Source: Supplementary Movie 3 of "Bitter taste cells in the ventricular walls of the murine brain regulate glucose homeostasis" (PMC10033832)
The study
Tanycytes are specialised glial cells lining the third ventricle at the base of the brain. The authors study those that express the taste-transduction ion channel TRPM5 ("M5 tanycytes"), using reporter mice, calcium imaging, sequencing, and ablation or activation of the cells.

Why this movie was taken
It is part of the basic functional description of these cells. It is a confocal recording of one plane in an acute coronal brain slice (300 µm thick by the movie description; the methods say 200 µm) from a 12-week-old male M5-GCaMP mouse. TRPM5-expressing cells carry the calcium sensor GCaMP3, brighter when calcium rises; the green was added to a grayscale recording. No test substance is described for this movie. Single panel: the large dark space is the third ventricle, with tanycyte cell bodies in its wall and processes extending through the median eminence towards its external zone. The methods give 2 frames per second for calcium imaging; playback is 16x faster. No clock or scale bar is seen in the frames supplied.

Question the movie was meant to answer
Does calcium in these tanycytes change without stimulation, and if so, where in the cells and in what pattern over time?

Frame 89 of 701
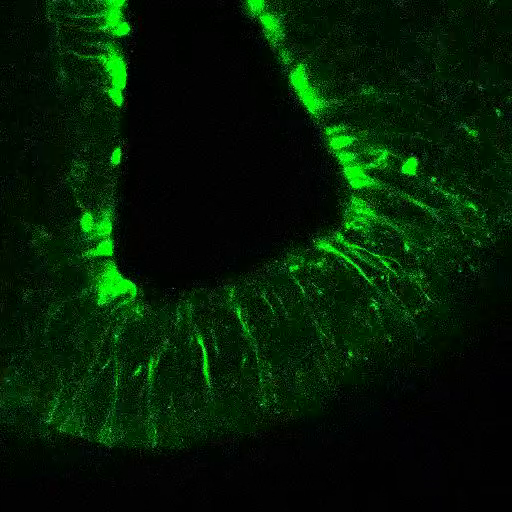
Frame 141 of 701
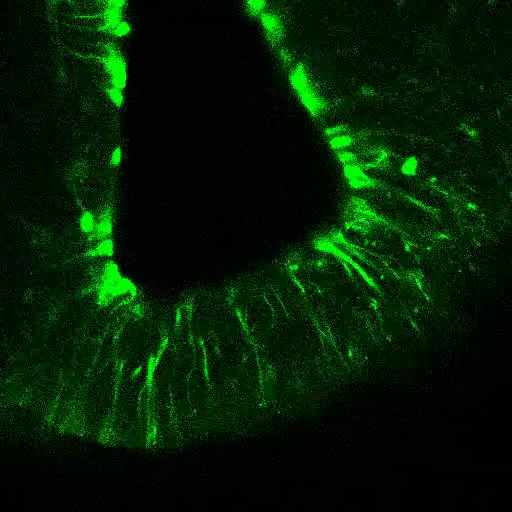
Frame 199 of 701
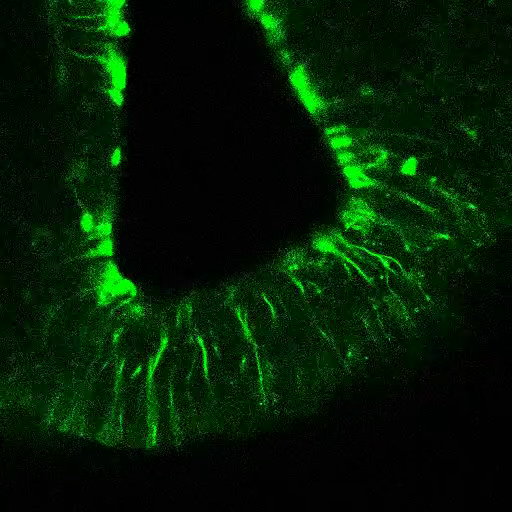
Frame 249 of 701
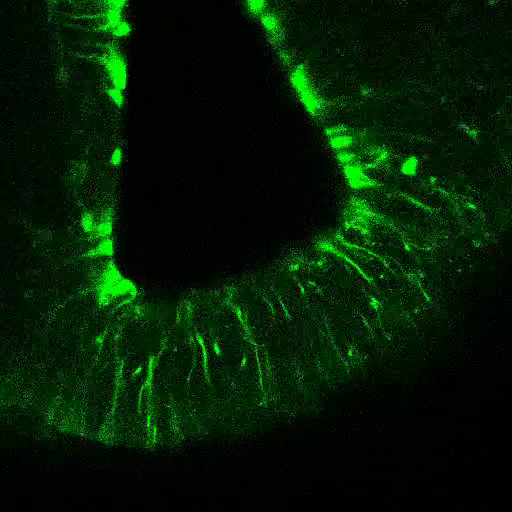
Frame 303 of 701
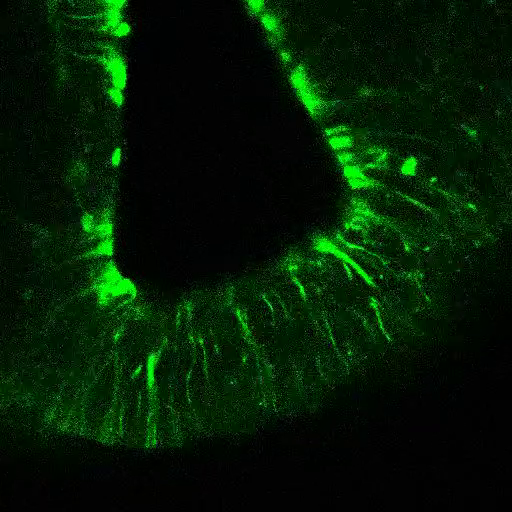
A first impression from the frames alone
Basal calcium waves are triggered often, but only some invade the whole tanycyte. Seen: the notes count about 17 pulses entering the outer process, on average about 19 s apart, but only about eight large rises. Examples are a failed wave then a full one (frames 249-303), a stalled wave then a full one (343-389), and a sixth wave that barely reaches the apical end followed by three outer pulses that die before the proximal half (489-577). Known: regenerative calcium release can fail where stores or release channels are refractory. Inference: the part nearest the portal side acts as a frequent trigger, and a gate along the process decides which events are reported to the ventricular side. Such partial conduction would filter events inside one glial cell. The late run of failures could also reflect rundown or slight focal drift.

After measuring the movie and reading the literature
Glial calcium waves often stop partway along
In one cell of a resting mouse brain slice, calcium pulses appear about every 18 seconds in the outer part of its long process, but only 8 of 18 are matched by activity in the half nearest the ventricle, and 4 of those 8 are two waves from opposite ends meeting in the middle.

What cannot be tested here comes first. There is one slice, one plane and no drug, so cause is open, and nothing proves that the two ends of this cell have independent pacemakers.

Tanycytes reach from the ventricle towards the portal vessels, so it matters whether a calcium signal at one end is heard at the other. The first reader proposed that in one thick process frequent outer pulses are filtered by a gate before they reach the ventricle. I traced that process.

The observation holds. Eighteen pulses appear in the faint outer part, on average every 18.5 s, and the count falls inward: about 11 in the shaft, 8 in the proximal half, 7 at the apical end. Three of the misses met a still-active proximal part and cannot be scored, leaving seven clean failures. These stop at different places, some inside a bright shaft that later waves light up, and failed and full pulses follow the same track to about a pixel where measurable. Drift is below half a pixel, and strong waves return late. One branched neighbour thins likewise, 26 to 8.

The interpretation needs narrowing. Of eight proximal activations, four are meetings: both ends rise first and the middle last, reproduced in each lateral half of the process. One starts in mid-process. Three are base-led and only one of these is a clean full crossing. So most 'full' events are not outer waves let through. Outer pulses still couple to mid-process activation (7 against 2.6 by chance, p=0.009), while apical onsets show no detectable locking to them (p=0.41), though seven events give little power. The neighbour offers at most two of eight similar events, so I do not generalise. A second cell under the apical bulb remains possible.

A refractory gate is not shown: its apparent support (p=0.009) is matched by random shifts (p=0.43), and two pulses failed after long quiet. Weak pulses tend to fail (rho 0.51), but not in the yes/no test (p=0.088) nor in the neighbour.

The paper plots this same process in Fig. 2b, with more process than soma spikes, and says rises can occur in one part of the cell. Fig. 4 and the supplement add no within-cell analysis. Astrocyte events that fade before the soma are known (PMC11089000), and tanycyte processes are known to conduct both ways. What remains new is modest: counts, graded stop points and meeting waves in one tanycyte.

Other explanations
1. Recovery-time (refractory) gate, the reader's mechanism: about 25%. Among stronger pulses, successes came 41-75 frames after the last proximal wave and failures 20-44 (p=0.009). Against: circular shift gives the same gap (39 observed, 42 expected, p=0.43); pulses 547 and 573 failed after 53-79 quiet frames; the neighbour shows no interval effect (rho -0.26, p=0.20). Not excluded, not shown.

2. Failed waves continue out of plane: about 10-15%. Against: varied stop points inside a bright shaft. For: brightness drops abruptly at s about 72 and the faint late pulses stop near there. Volume imaging not available.

3. Outer and proximal parts are different cells: about 15%. Lateral-position test: at s 80-100 failed pulses are centred at 0.6-1.2 px and full ones at 0.8-1.2 px, the same track. At s 58-70 full ones lie at -0.2 to 0.7, and the 6 measurable failed ones at -0.9 to 0.6; 4 of 10 were too weak to place. Two processes closer than about 1 px, or stacked in depth, would pass this test.

4. The apical bulb is a second, overlapping cell: about 25%. The rim rise does not exclude it, and 4 of 8 'meetings' depend on it. For one cell: the apical rise travels down to s 30-50 in order in all 4.

5. Rundown, bleaching, drift or compression: under 5%; strong events return late.

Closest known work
Nearest for the cell: PMC10033832 (source, opened), which plots this process and states that rises can stay in one part. Nearest for the principle: PMC11089000 (opened): in hippocampal astrocytes of awake mice some events start in distal processes, fade and fail to reach the soma, conditional on arousal and prior calcium. What is left as new is small: graded stop points, counts and meeting waves in one tanycyte.

PMC5363357 (opened): tanycyte processes carry signals in both directions; no failures in the passages read.
PMC11649242 (opened): astrocyte soma recruited once about 23% of the arbor is active; sensory-evoked.
PMC8806189 (opened): Muller glia, lateral-process transients often without stalk transients; developing retina.
PMC4300085 (opened): model of abortive and propagating calcium waves, citing Xenopus oocytes.

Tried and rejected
Refractory-gate test: p=0.009 but reproduced by a circular-shift null (p=0.43). Gap from thresholded activity: unreliable with a drifting baseline, and no effect (p=0.57). Preceding interval and amplitude in the branched neighbour: no effect (p=0.20, 0.68). Repeat of the two-site pattern in the neighbour: mostly outer-to-apex, at most 2 of 8 otherwise, and several profiles blurred by closely spaced pulses. An earlier wording that the apical end 'keeps its own 42 s clock' is withdrawn: only 4 apical-led starts. The left process was first considered as the target; its trace crosses overlapping processes.

